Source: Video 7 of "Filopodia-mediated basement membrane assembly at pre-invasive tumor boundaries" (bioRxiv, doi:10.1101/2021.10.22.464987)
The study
The authors use MCF10DCIS.com cells, a human breast cell line that models ductal carcinoma in situ (a pre-invasive breast tumour enclosed by a basement membrane). They study filopodia (thin, actin-rich, finger-like protrusions), the filopodia-inducing motor protein myosin-X, and how tumour cells interact with the matrix around them, in culture and in mouse xenografts.

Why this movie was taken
It is part of the basic description of the 3D spheroid culture. Cells were seeded singly in Matrigel, left for three days to form spheroids, then imaged live on a spinning-disk confocal microscope (63x). No drug treatment or gene silencing is mentioned. The single grey channel is most likely Lifeact-mRFP, which labels filamentous actin; the study's cell line carries it, but the caption does not name the marker. Two spheroids are shown side by side; no difference in treatment between them is stated. The printed clock runs from 0 to 418 min over 210 frames, about 2 min apart. Scale bar 25 µm.

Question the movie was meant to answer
How do the cells within a spheroid, and each spheroid as a whole, behave over several hours in 3D culture?

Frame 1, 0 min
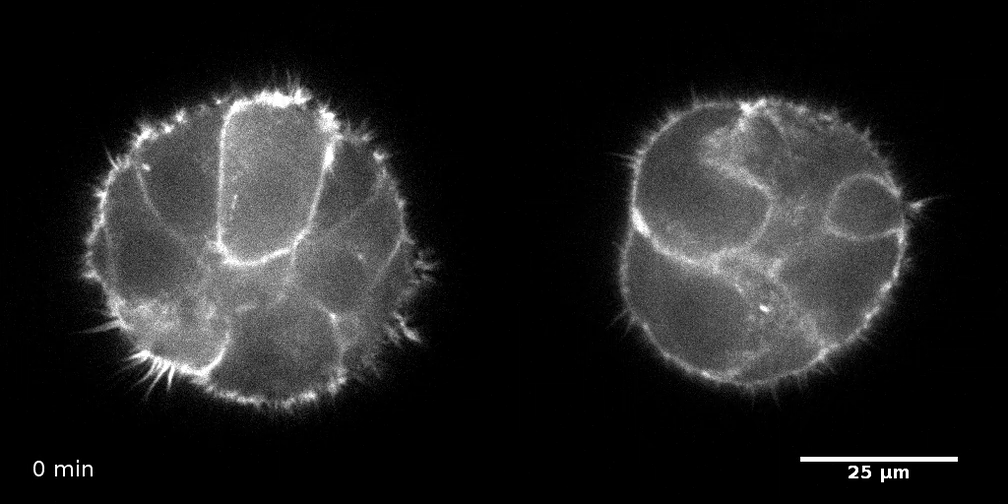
Each spheroid is a small solid clump of breast tumour cells, probably clonal because the cells were seeded singly and left three days to divide in Matrigel, a gel rich in laminin and collagen IV. Every cell has an actin cortex under its membrane, where myosin II generates tension. In epithelia generally, cadherin junctions couple neighbouring cortices, while integrins link the outer surface to matrix. Filopodia, built from bundled actin and often carrying myosin-X at their tips, probe that matrix. The movie asks whether such a clump is static, or whether its cells rearrange, divide and move it as a unit.

At the start, both spheroids are compact and rounded, about 45–50 µm across, with no clear lumen in this optical section. The actin signal, presumably Lifeact, is polarised: dense cortex and filopodia face the matrix, while most cell–cell contacts carry thinner actin. Filopodia are more prominent on the left spheroid, including a fan of long ones from a single cell, so protrusive activity differs locally. One tall cell there has an unusually strong outline and brighter cytoplasm, reflecting either a more contractile cortex or simply higher probe expression. In the right spheroid, curved, bulging contacts suggest unequal tension or pressure between neighbours. One frame cannot show whether anything is moving.

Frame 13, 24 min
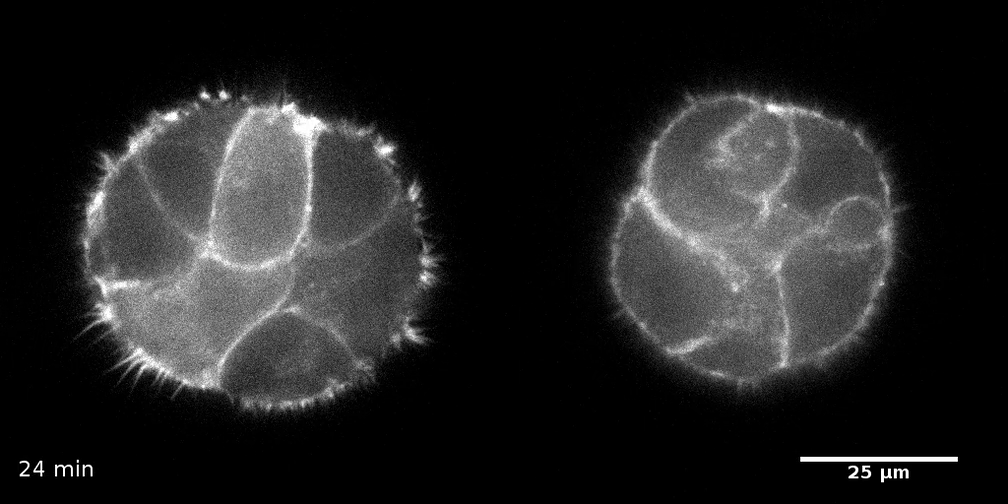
The cells are already changing shape and sliding past one another within 24 minutes, while each spheroid stays compact. In the left spheroid, the tall, strongly labelled cell steadily narrows its matrix-facing side from roughly 17 to 11 µm, and its neighbour clockwise around the rim takes up a larger share of the section. Actin concentrates at the corner between them. That would fit actomyosin tension narrowing the cell's outer face, but the cell could also be tilting or moving through the optical plane. Several blurred contacts there resolve into sharp lines, including the arch over the lowest cell, which suggests cells moving in depth. The filopodial fan persists on the same cell, so its protrusive zone is sustained.

The right spheroid is already rotating as a group: contacts all around its rim swing clockwise by roughly 12–25°, about 0.6–0.7° per minute, so its outer cells move together rather than merely bending single contacts. The small rounded profile shrinks meanwhile, so some movement in depth accompanies the turn. Its most prominent filopodia have gone, showing local turnover or exit from focus.

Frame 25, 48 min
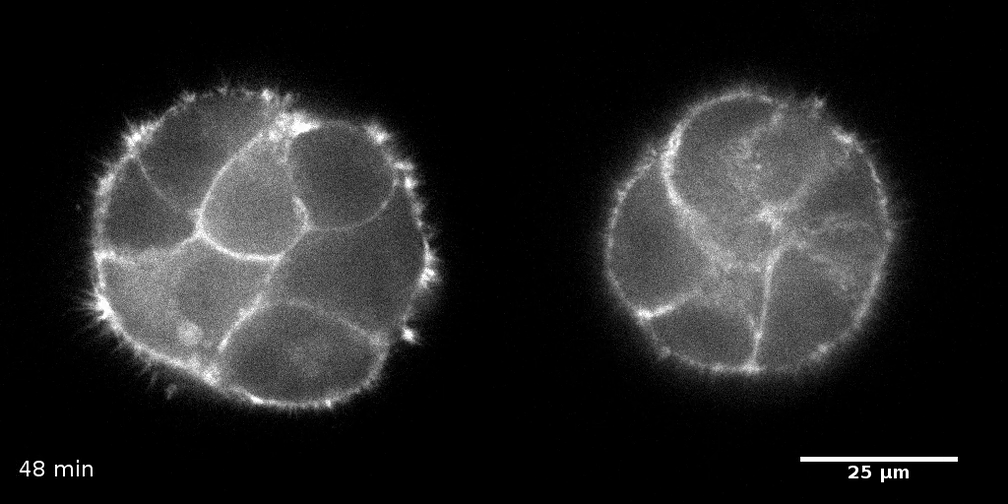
The left spheroid is displacing one cell from the matrix, while the right one keeps rotating. On the left, the tall, strongly labelled cell tapers to a point at the rim by about 36 min, then leans toward its clockwise neighbour as its counterclockwise neighbour spreads across the gap. A dense actin patch marks where they meet at an indented surface. Contraction at that site probably draws the cell inward, but neighbours crowding in or a tilt out of the section could look similar.

On the right, rim contacts advance clockwise by another 11–25°, steadily rather than in a jump, so the turn quickens slightly to about 0.8° per minute. That favours collective rotation, though bending contacts and the fading small profile show that cells also rearrange or move in depth.

The left spheroid's filopodial fan gathers into a tight tuft, then largely disappears as that flank flattens, while the lowest cell bulges outward. Protrusions may be releasing the matrix there, or leaving focus.

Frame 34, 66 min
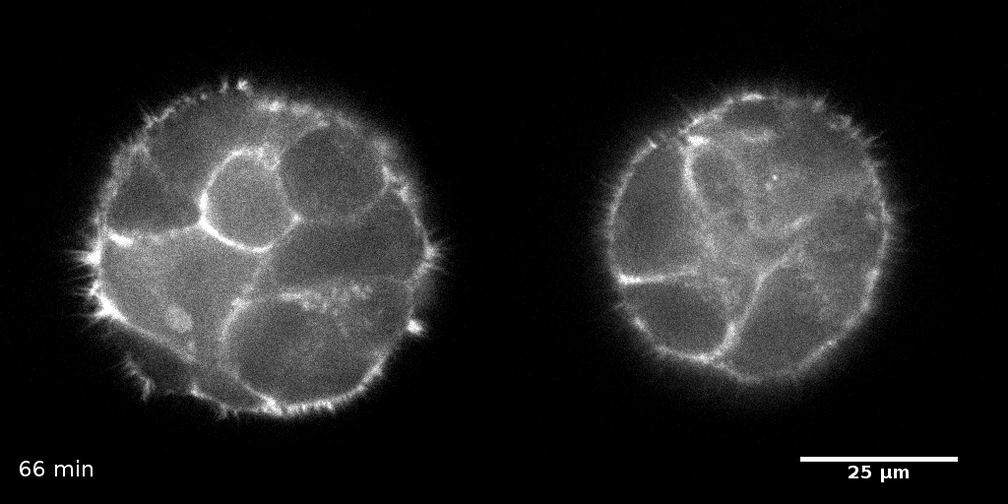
The left spheroid's strongly labelled cell has now lost its matrix contact in this section. From about 56 min its tapered outer end withdraws, and by 60 min it is a rounded profile roughly 15 µm across, enclosed by neighbours that meet over it and smooth the indented surface. The dense rim actin disperses, leaving a small patch on the cell's outward side, as expected if a contractile or adhesive attachment retracted. It shows no fragmentation, so this looks like rearrangement rather than death, though it may still touch matrix above or below.

On the flattened lower flank, a dim, filopodia-bearing profile widens outside the old border. Probably a cell is spreading into the plane, so the flattening did not mean lasting loss of protrusion there.

In the right spheroid, separate rim contacts have all moved clockwise by about 15° in 18 minutes, strengthening the case for collective rotation at nearly 1° per minute. Its central contacts reorganise meanwhile, so the cells are not turning as a perfectly rigid body.

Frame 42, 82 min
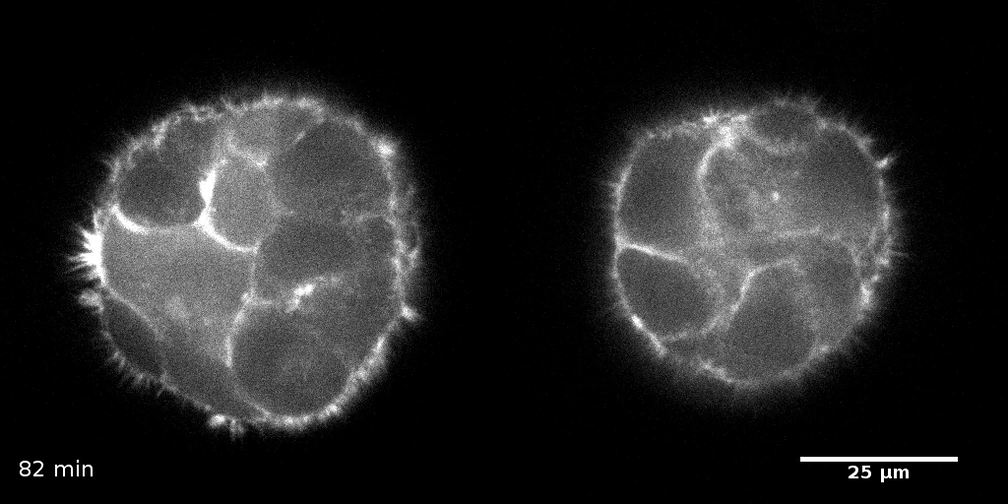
The left spheroid is taking a cell into its outer layer on the lower flank while its displaced cell stays enclosed. The dim, filopodia-bearing cell now sits flush with its brighter neighbour. That neighbour's thick, matrix-facing cortex thins to an ordinary cell–cell contact where they meet, and its filopodia concentrate into one dense tuft on its remaining exposed face. Cadherin engagement probably lowers cortical tension at such new contacts, though focus could contribute.

The enclosed cell narrows from about 15 to 10 µm, and actin intensifies against its counterclockwise neighbour, consistent with local contractility or squeezing. On the opposite flank, a dark cell loses its rim contact in this section as that side flattens, so a second cell may be displaced or tilting from view.

In the right spheroid, rim contacts advance another 15–25° clockwise, so rotation persists at about 1–1.5° per minute. A bright internal spot, about 8 µm from the centre, moves the same way but turns only about 10°, so the interior follows the rim at roughly half its pace rather than as a rigid body.

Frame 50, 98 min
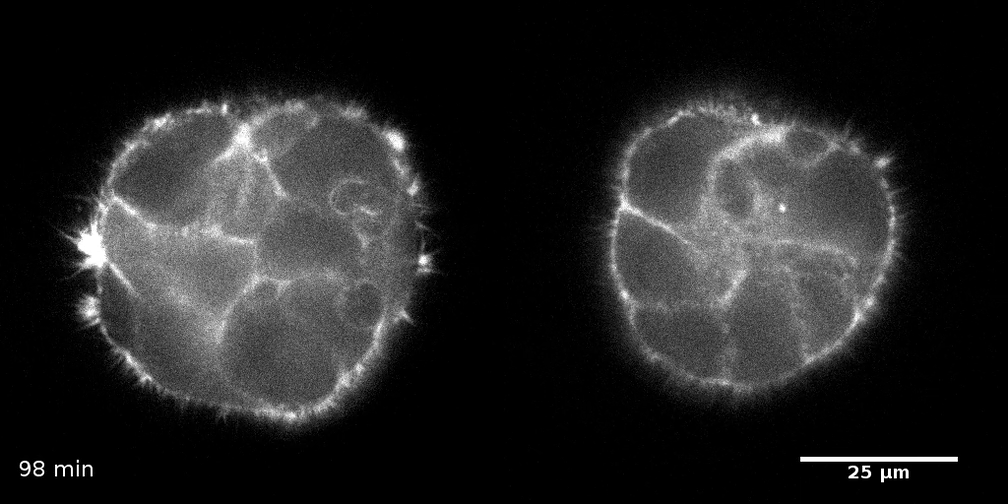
The left spheroid's displaced cell is reaching back toward the matrix, so its enclosure was not a stable exit from the outer layer. From about 88 min the dense actin along its counterclockwise side disperses and its outline sharpens into a wedge. Actin then gathers at the wedge's tip, where the contacts converge just under the rim. Renewed protrusion or contraction along those contacts could do this, as could tilt back into the section. The opposite flank bulges, and curled contacts and a small rounded profile appear inside it, probably interdigitating cells or one entering the plane. The filopodial tuft, now brighter and with longer spikes, marks persistent local protrusion, and perhaps traction.

In the right spheroid, rim contacts move another 18–24° clockwise, a little over 1° per minute. A new contact splits the lower rim into an additional cell profile, without visible rounding or furrowing, so a cell moving into the section is likelier than division. The internal spot swings about 15° with the rim, so the interior now nearly keeps pace.

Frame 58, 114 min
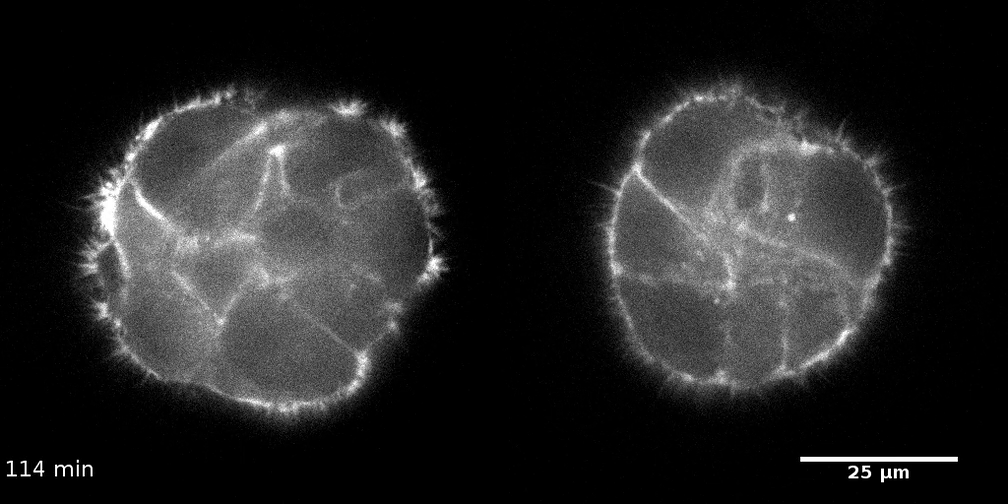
The left spheroid is remodelling the contacts around its displaced cell, which may be regaining its place in the outer layer. By 104 min the dense actin where those contacts converged splits into a diagonal contact, which then thins, and a separate sharp peak. Between them, the cell's cytoplasm appears to open toward the rim, as junction exchange could produce, but that cytoplasm also dims by about a fifth, as a cell sinking out of the section would.

On that spheroid's left flank, the compact filopodial tuft spreads into a broad protrusive front and shifts clockwise with the adjacent contact by roughly 10°. The opposite rim barely moves, so this is local sliding, perhaps filopodia-assisted, rather than clear whole-spheroid rotation.

In the right spheroid, several rim contacts advance another 10–20° clockwise, while one lower contact lags. A long internal contact swings the same way, and the internal spot pauses from about 96 to 108 min, then moves about 1.5 µm clockwise. Interior and rim are therefore coupled, but loosely. A notch forms beside a bulging outer cell, suggesting uneven tension or crowding.

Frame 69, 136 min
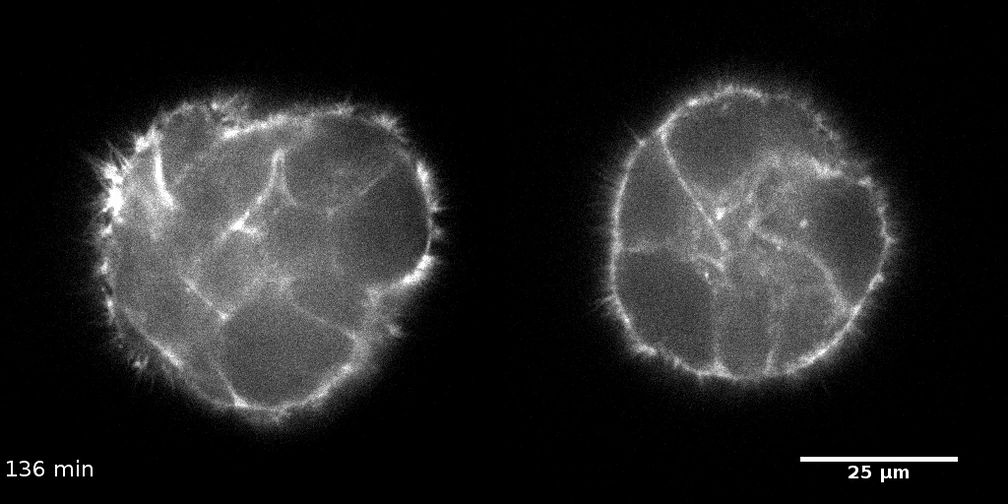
The neighbour covering the left spheroid's displaced cell withdraws along the rim, so a cell beneath it comes to face the matrix, but this may not be the displaced cell. Cytoplasm there is now about a quarter dimmer than that cell's was at 98 min, so the displaced cell may instead have sunk out of the section. The neighbour's matrix-facing side shrinks from roughly 22 to 11 µm, and dense actin builds along the border beneath it, mainly after 128 min, although its dim, speckled margin still overlies part of that border. On its other side, the filopodia-bearing cell builds a dense burst of long spikes by about 124 min, and their shared, actin-rich contact slides about 8 µm clockwise. Traction by that cell could be wedging the neighbour aside, though the neighbour may be leaving the plane. Beneath them, a broad contact shortens into a compact actin node, as contractile junction exchange would produce. The opposite flank bulges and its cleft deepens.

In the right spheroid, clockwise rotation continues unevenly: the leading upper contact advances about 18°, others nearer 10–15°, and the lowest only a few degrees. Outer cells therefore stretch or compress while turning. The small central profile disappears, probably by moving in depth.

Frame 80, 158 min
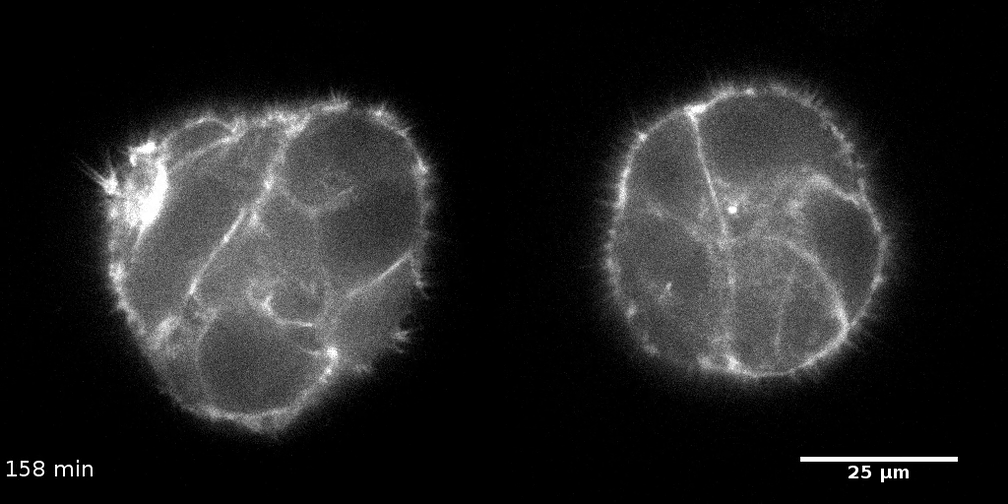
The left spheroid is straightening and tightening its internal contacts while outer cells close over exposed surfaces. The zigzag contact and its actin node resolve by about 150 min into one long, nearly straight junction, as tension along it would produce. Beside it, an elongated cell spans the section to the rim; its cytoplasm is about a quarter dimmer than the displaced cell's was, so it is probably a different cell or only an edge of that one. The filopodia-bearing cell condenses to a profile about 9 µm wide, its actin brightening sharply after 150 min; cortical contraction probably contributes, though it could be tilting from view. The covering neighbour persists as a thin cap that spreads over the dense actin border beneath it.

On the opposite flank, a dim cell fills the cleft from about 144 min, and thick matrix-facing cortex again becomes a thinner contact, supporting contact-induced cortical remodelling.

In the right spheroid, upper and left contacts advance about 15–20° clockwise, the right one only 7°, and lower contacts hardly at all. Shear between cells or a tilted rotation axis could explain this.

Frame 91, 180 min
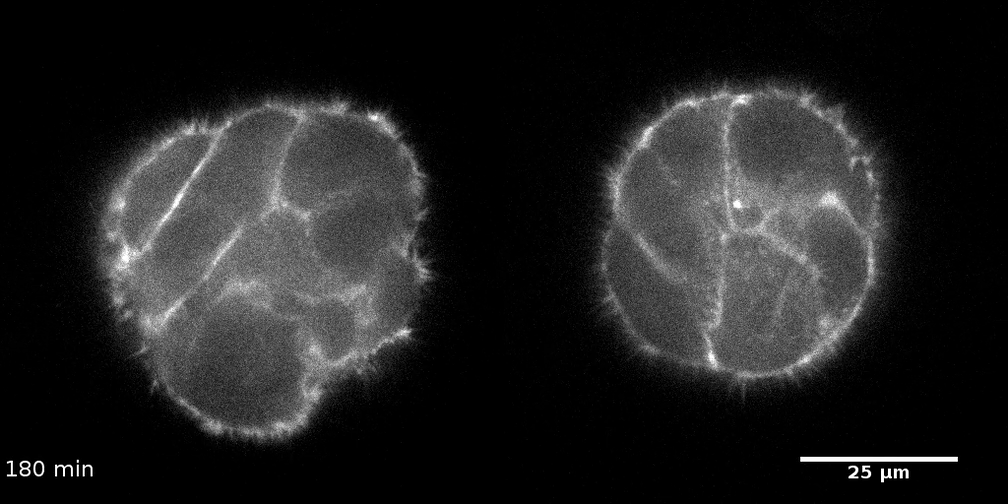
The left spheroid's covering neighbour is reclaiming the outer surface as the condensed, filopodia-bearing cell leaves the section. Between about 162 and 172 min, that cell's dense actin breaks into dispersing speckles, as expected if its spiky surface were seen face-on while sliding out of plane, though cortical relaxation could contribute. The neighbour's cap extends counterclockwise from roughly 12 to 20 µm and, by 176 min, meets the elongated cell along a sharp, straight junction. Cadherin adhesion and tension probably straighten it. On the lower right flank, a cleft deepens beside the bulging lowest cell after about 172 min, suggesting weakened cohesion or contraction there.

In the right spheroid, the upper contact advances about 20° clockwise, the right one about 14°, and the lower contact now about 9°. The lower lag was therefore temporary, again fitting loosely coupled rotation. The internal spot barely moves, while a contact appearing from about 162 min outlines another lower-left cell, probably entering the section.

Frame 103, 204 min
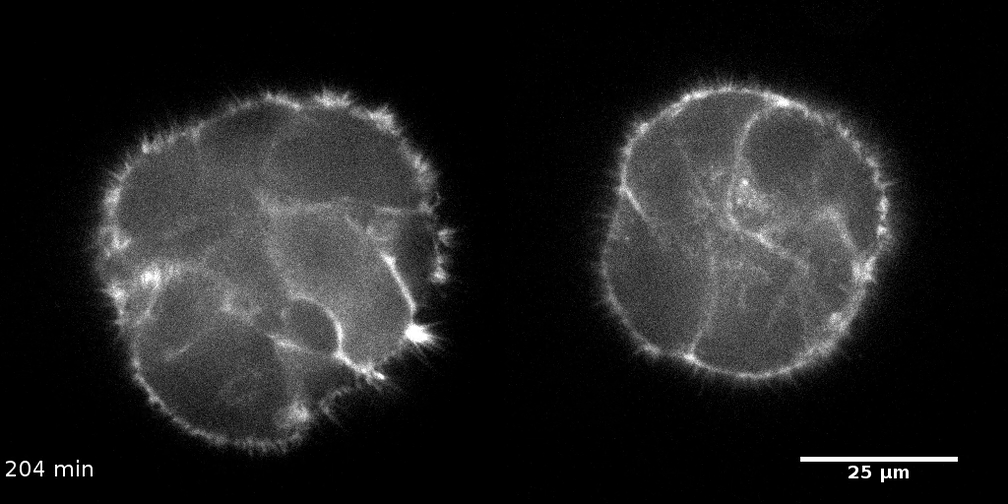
The left spheroid exposes a different, strongly labelled cell face to the matrix, possibly by rolling through the section. From about 184 min, spikes appear on its lower right flank; by 192 min a brighter cell emerges there, and its side contacts sharpen into dense lines. By 204 min, filopodia-bearing actin tufts mark both corners of its exposed face, about 9 µm wide, suggesting protrusion and adhesion concentrated where neighbours meet matrix. This may be the original displaced cell, but its identity cannot be traced. A dark neighbour widens outside its straight contact, while the opposite flank's long junction fades by about 200 min. Changes on both sides favour tilting or cells moving in depth, so loss of that junction need not mean loss of adhesion.

In the right spheroid, rim contacts advance 10–17° clockwise, slower but more evenly than before. Central contacts blur and reconnect into a curved boundary amid speckled actin, so coordinated rotation continues around a rearranging or depth-shifting core.

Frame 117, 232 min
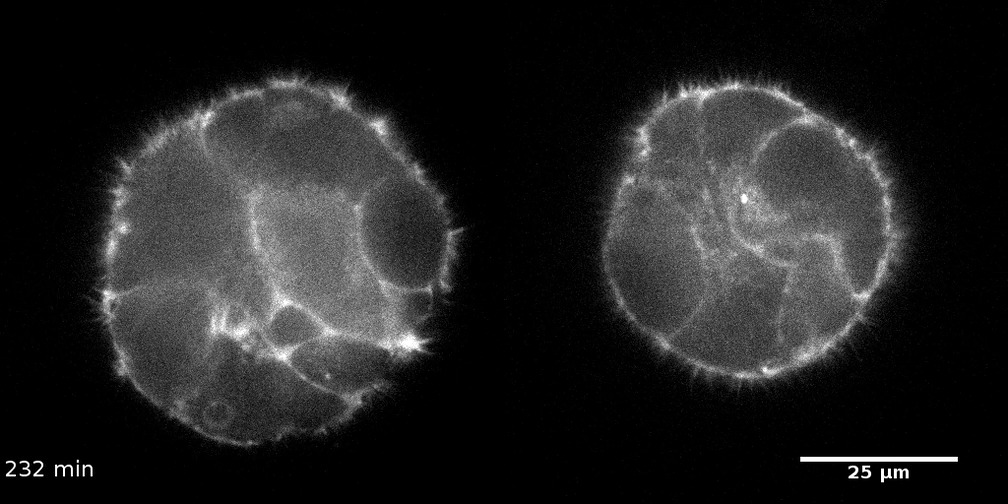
The left spheroid is again enclosing a strongly labelled cell. Its exposed face narrows from about 9 µm to a point at the upper tuft as the neighbour on its lower side slides about 8 µm counterclockwise along the rim and the lowest cell follows, filling the cleft. Actin along that closing face stays dense until about 222 min, then thins once the neighbour covers it, again suggesting that new cell–cell contact relaxes the cortex. The tuft barely moves, so it probably holds a last adhesion. The dark neighbour above widens and rounds, and their dense, straight contact dims and bows into the labelled cell, as lower junctional tension or higher pressure in the dark cell would produce. The cell's repeated exposure and covering suggests cells exchange matrix contact, though tilt remains possible.

In the right spheroid, rim contacts advance about 11–14° clockwise, so rotation slows to nearly 0.5° per minute. A notch with dense actin deepens at one upper-left contact by 222–228 min, then shallows, suggesting transient local contraction.

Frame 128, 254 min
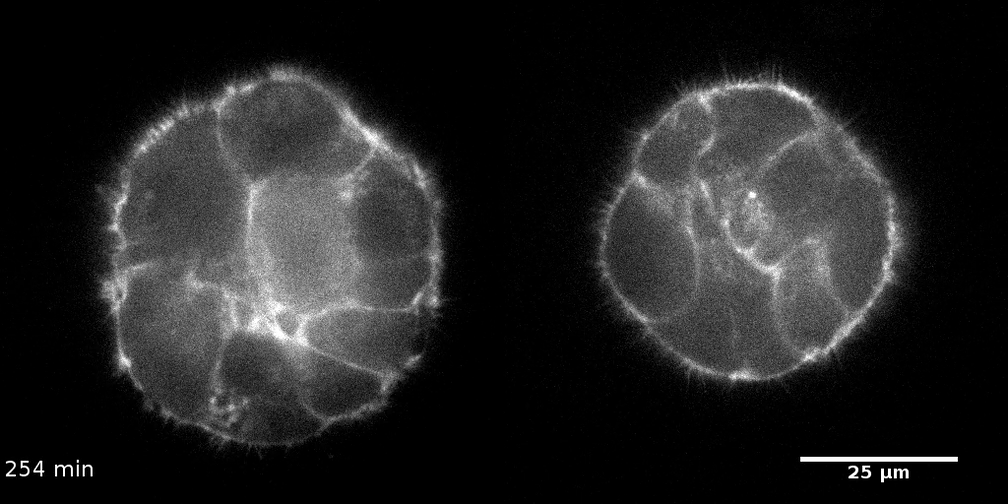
The left spheroid finishes covering its strongly labelled cell, and neighbours now share the outer surface it held. Actin along the lower closing contact intensifies as it arches at 236–240 min, then thins into a straighter junction by 244 min as the filopodial tuft disperses. Contraction probably helped release the last attachment before the new contact relaxed. A dim profile beneath the dark neighbour widens into the gap, while that neighbour's contacts blur by 254 min, so movement in depth contributes. Contacts along the lower right rim slide another 6–14° counterclockwise, so that flank is streaming toward the top rather than making a single closing movement. Deep to the closure, a small profile shrinks from about 7 to 4 µm within a dense actin ring, perhaps a cell process being squeezed or leaving the plane. The top cell narrows at the rim and bulges outward, consistent with lateral crowding or tension at its notched border.

In the right spheroid, contacts advance about 10–14° clockwise, with the upper one slower at its outer end, so rotation continues at roughly 0.5° per minute. Upper-left contacts sharpen around a small cell, suggesting local rearrangement or movement in depth during the turn.

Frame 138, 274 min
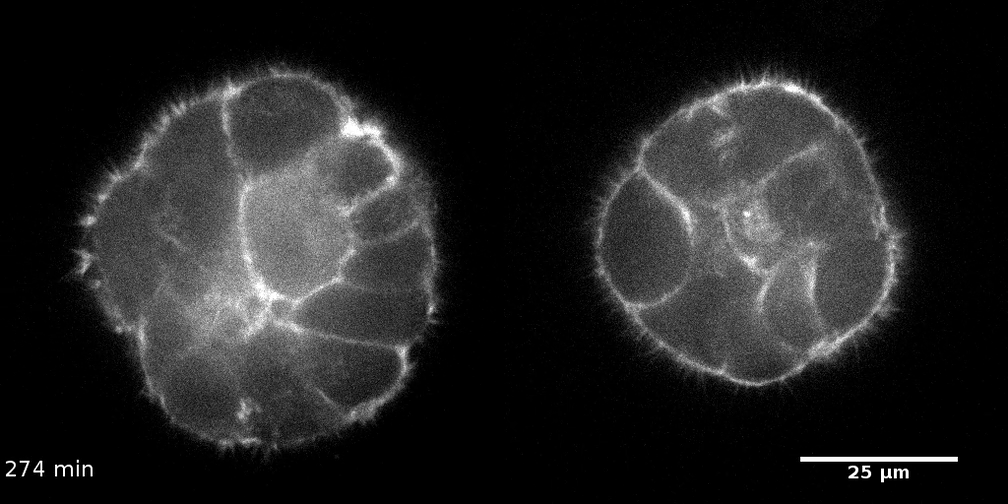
The left spheroid keeps its strongly labelled cell enclosed while two other cells expand their share of the outer layer. The enclosed cell's outline sharpens into an oval as its contacts, including those with the wedge-shaped cells beside it, become clear. The dense actin node beneath it partly disperses, fitting tension easing after closure. Those wedge-shaped cells keep sliding counterclockwise along the rim, one contact by about 12°.

Clockwise of the top cell, a small cell becomes visible from about 260 min. By 274 min its outer cortex has thickened strongly and curves inward against a dim neighbour, so actomyosin is probably rounding or constricting that face. On the opposite flank, a dim, spiky profile bulges about 5 µm outward, and its lower border slides about 8 µm counterclockwise along the rim. Filopodia-assisted spreading would explain this, but a cell entering the section could too.

The right spheroid keeps turning clockwise, though slowly: most contacts advance about 6–14°, near 0.4° per minute, and the upper one lags. The lower-left dark cell's outline sharpens, while the small upper-left cell's contact breaks into speckles, suggesting movement in depth.

